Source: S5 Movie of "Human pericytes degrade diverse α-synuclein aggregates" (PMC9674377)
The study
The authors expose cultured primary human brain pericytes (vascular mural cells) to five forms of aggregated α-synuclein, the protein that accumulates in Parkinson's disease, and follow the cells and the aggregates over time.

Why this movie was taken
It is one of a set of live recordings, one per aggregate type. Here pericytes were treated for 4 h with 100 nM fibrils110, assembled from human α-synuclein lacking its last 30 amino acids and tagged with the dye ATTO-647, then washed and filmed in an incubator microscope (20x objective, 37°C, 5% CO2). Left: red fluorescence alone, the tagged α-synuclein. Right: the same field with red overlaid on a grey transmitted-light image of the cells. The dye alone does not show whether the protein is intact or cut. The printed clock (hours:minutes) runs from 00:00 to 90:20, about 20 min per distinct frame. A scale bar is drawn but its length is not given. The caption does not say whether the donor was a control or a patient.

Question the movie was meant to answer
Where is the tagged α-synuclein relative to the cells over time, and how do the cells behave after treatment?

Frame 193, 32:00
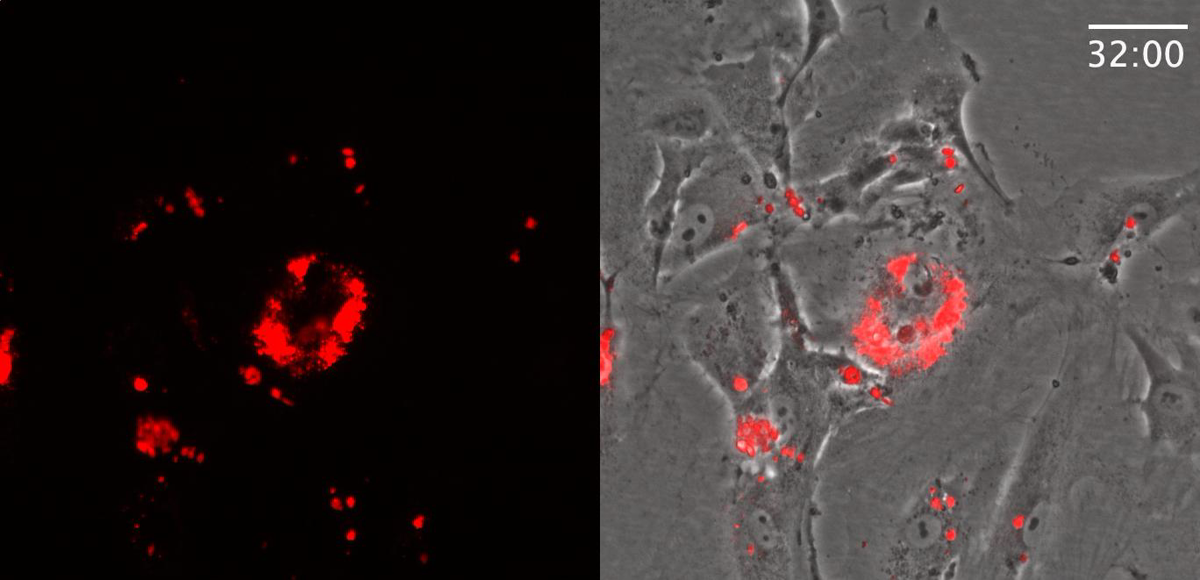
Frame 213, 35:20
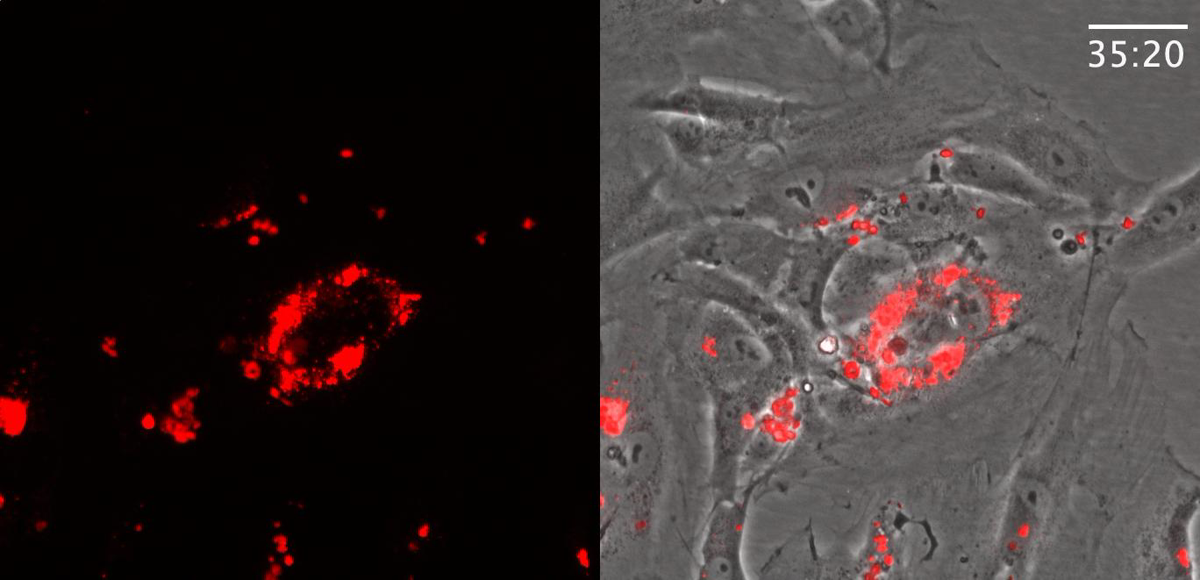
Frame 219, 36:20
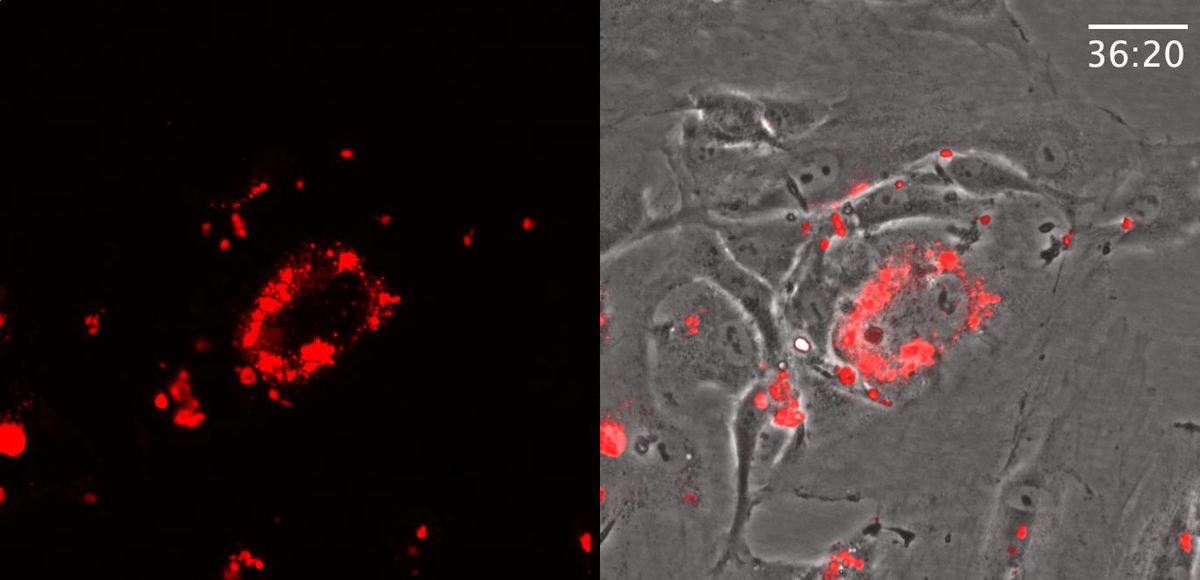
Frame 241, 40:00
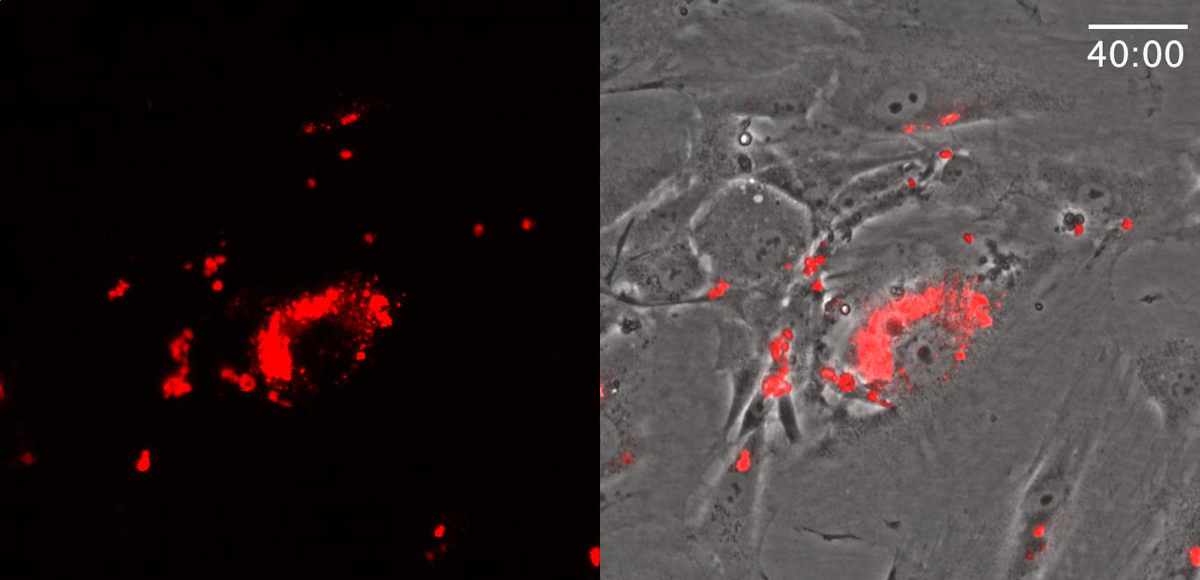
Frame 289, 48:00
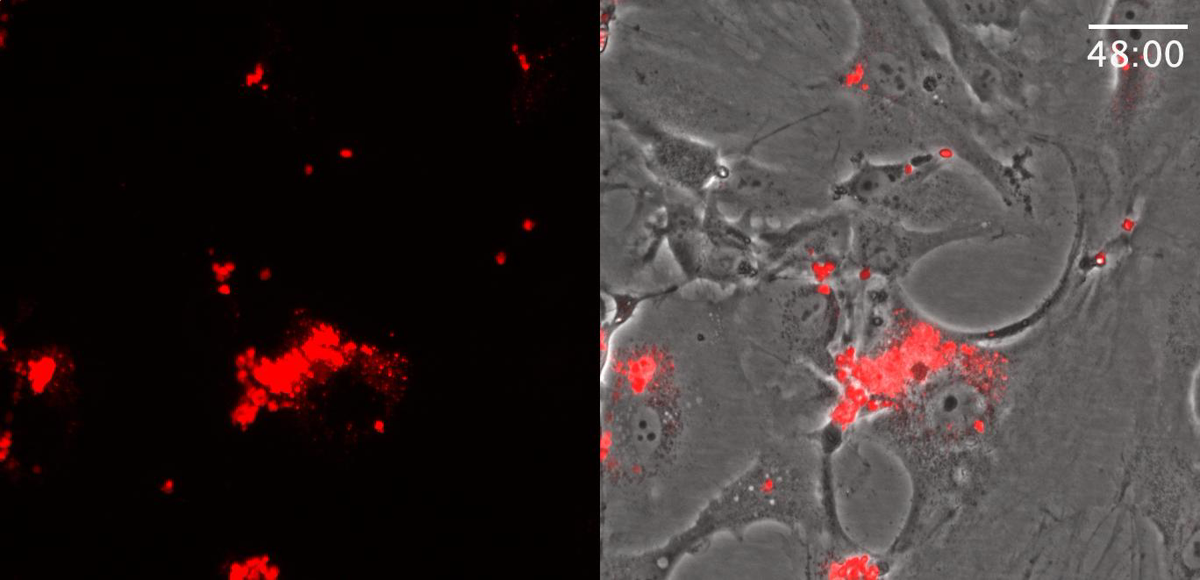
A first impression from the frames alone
Thin pericyte strands repeatedly end at immobile tagged spots, as if aggregates were adhesion points. Seen: an upper spot and a side spot stay put from about 31 h to the end, and cell processes converge on or stretch between them. The strand between two spots lets go at one end at 56:10-56:30 while both spots hold. A spindle snaps at 67:30-67:50 and its upper end rounds up around tagged compartments that barely move. Known: retracting cells leave tethers at strong adhesions. Inference: substrate-bound aggregates may pin membrane, or retraction may leave aggregates at existing adhesions. Aggregates could then change contractility mechanically, without uptake.

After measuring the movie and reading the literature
Two stuck α-synuclein specks where cell strands meet
Two of the tagged α-synuclein specks in this movie stay stuck in place for over two days while pericytes come and go, and cell strands sometimes end beside them, but strands are just as common around moving specks, so the movie does not show that α-synuclein acts as an anchor.

The claim that thin strands prefer to end at fixed tagged spots did not pass the test I could run. After erasing each spot, the two fixed spots had ridge fractions of 0.250 and 0.219 around them. Moving tagged spots had 0.245 (n=324), and random points 0.122, with the pair ranking at 92% and 85%. Tagged material lies where cells and their borders are. This proxy counts strands nearby; a test of true corners beside gaps failed its own visible examples twice and says nothing. There was no untreated movie and no inert particle of matched size.

What is seen is simpler. Two of two named spots stay within a few pixels from 31 h to 90 h, found in 358 of 358 frames, while other linkable small tagged spots move a median of 19 px in six hours. They are not blemishes: both began beside or over a nucleus, came to rest by about 14-20 h, and were then passed by different cells.

Both mechanical events are real, one of each. At 56:10-56:30 a strand lets go near the upper spot and holds near the side spot, with no recoil of either. At 67:30-67:50 a spindle parts and its upper stump rounds up around a small tagged pair that moves by 1-2 px. No recoil fits either a stiff hold or no load.

In one of five other movies (fibrils65) one fixed tagged clump is the corner of a gap for hours, by eye, although its strand score is ordinary and below that of other tagged spots. In the same movie a tagged speck lies bare without strands. The Fibrils movie has a fixed spot without clear strand tips, and Ribbons is ambiguous.

The most likely account is that clumps brought by cells come to rest on the dish or in stuck membrane, and moving cells catch there or on ordinary adhesions nearby. The resting place, membrane wrapping, force and any role of α-synuclein as glue are untested.

The source paper's searched text, Figs 1, 2, 3 and 6, S1 Fig and script do not treat this. The nearest paper opened describes pericyte strands that carry α-synuclein as cells part. What is left as new is a small observation: two long-stationary clumps in this movie, and one alike in another, that successive cells meet. I score it low.

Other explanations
1) α-Synuclein clump is itself an adhesive anchor (about 10%). For: 2 spots here and 1 in S3 serve at times as corners; an untagged fixed speck in S3 (n=1) had few ridges nearby, 0.075 and 0.6 crossings. Against: moving spots score the same; a tagged speck lay bare without strands; the spots do not recoil on release, which fits a stiff hold or no load.
2) Coincidence: tagged material lies among cells and borders, and the eye selects striking frames (about 20%). For: ranks of 85-92% against random, 78-92% in S3. Against: spots fixed for days that were repeatedly met, and the S3 gap corner (by eye).
3) Imaging artefact: drift, fixed blemish, repeated frames (under 3%). Against: both spots arrive with cells, other spots move, frames differ.
4) For the 67:30 stump alone: the dots sit inside a process or neighbour whose upper end stays attached. I think this likely; inference.

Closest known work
Nearest opened: PMC5322400, same group. Human brain pericytes form thin strands mostly as two cells move apart, and α-synuclein particles pass along them; the nanotubes are defined as not attached to the substrate, and connections to the substrate are noted during mitosis. Same: strands between separating pericytes with α-synuclein nearby. Left as new: long-stationary tagged clumps repeatedly met by different cells; no mechanism.
Not opened, abstracts only: PMC7837481 (α-synuclein fibrils stick to cell surfaces and are hard to remove); PMC7617726 and PMC11473597 (migrasomes form at tips and junctions of retraction fibres); PMC10920918 (retraction fibres as integrin adhesions); PMC6003176 (gamma-synuclein, β1 integrin and FAK, different protein and cells); PMC2630307 and PMC9573118 (other amyloid-like fibrils and integrin signalling or attachment).

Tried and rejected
Cell-free-gap (corner) test, twice: failed its positive frames, called uninformative. Pasting a spot into random places: the erasing step removed it, so it shows only that the erased area cannot affect the score. Flat-background score in the first ring test: discarded because spots and debris raise contrast. Automatic tracks of two neighbouring spots jumped between objects. Backward tracks of both spots broke early (frames 73 and 31), so arrival was judged by viewing. Summed field shift reflects cell motion and was not used as drift. The tagged pair in the snap event merges with other objects in some frames, which were left out.

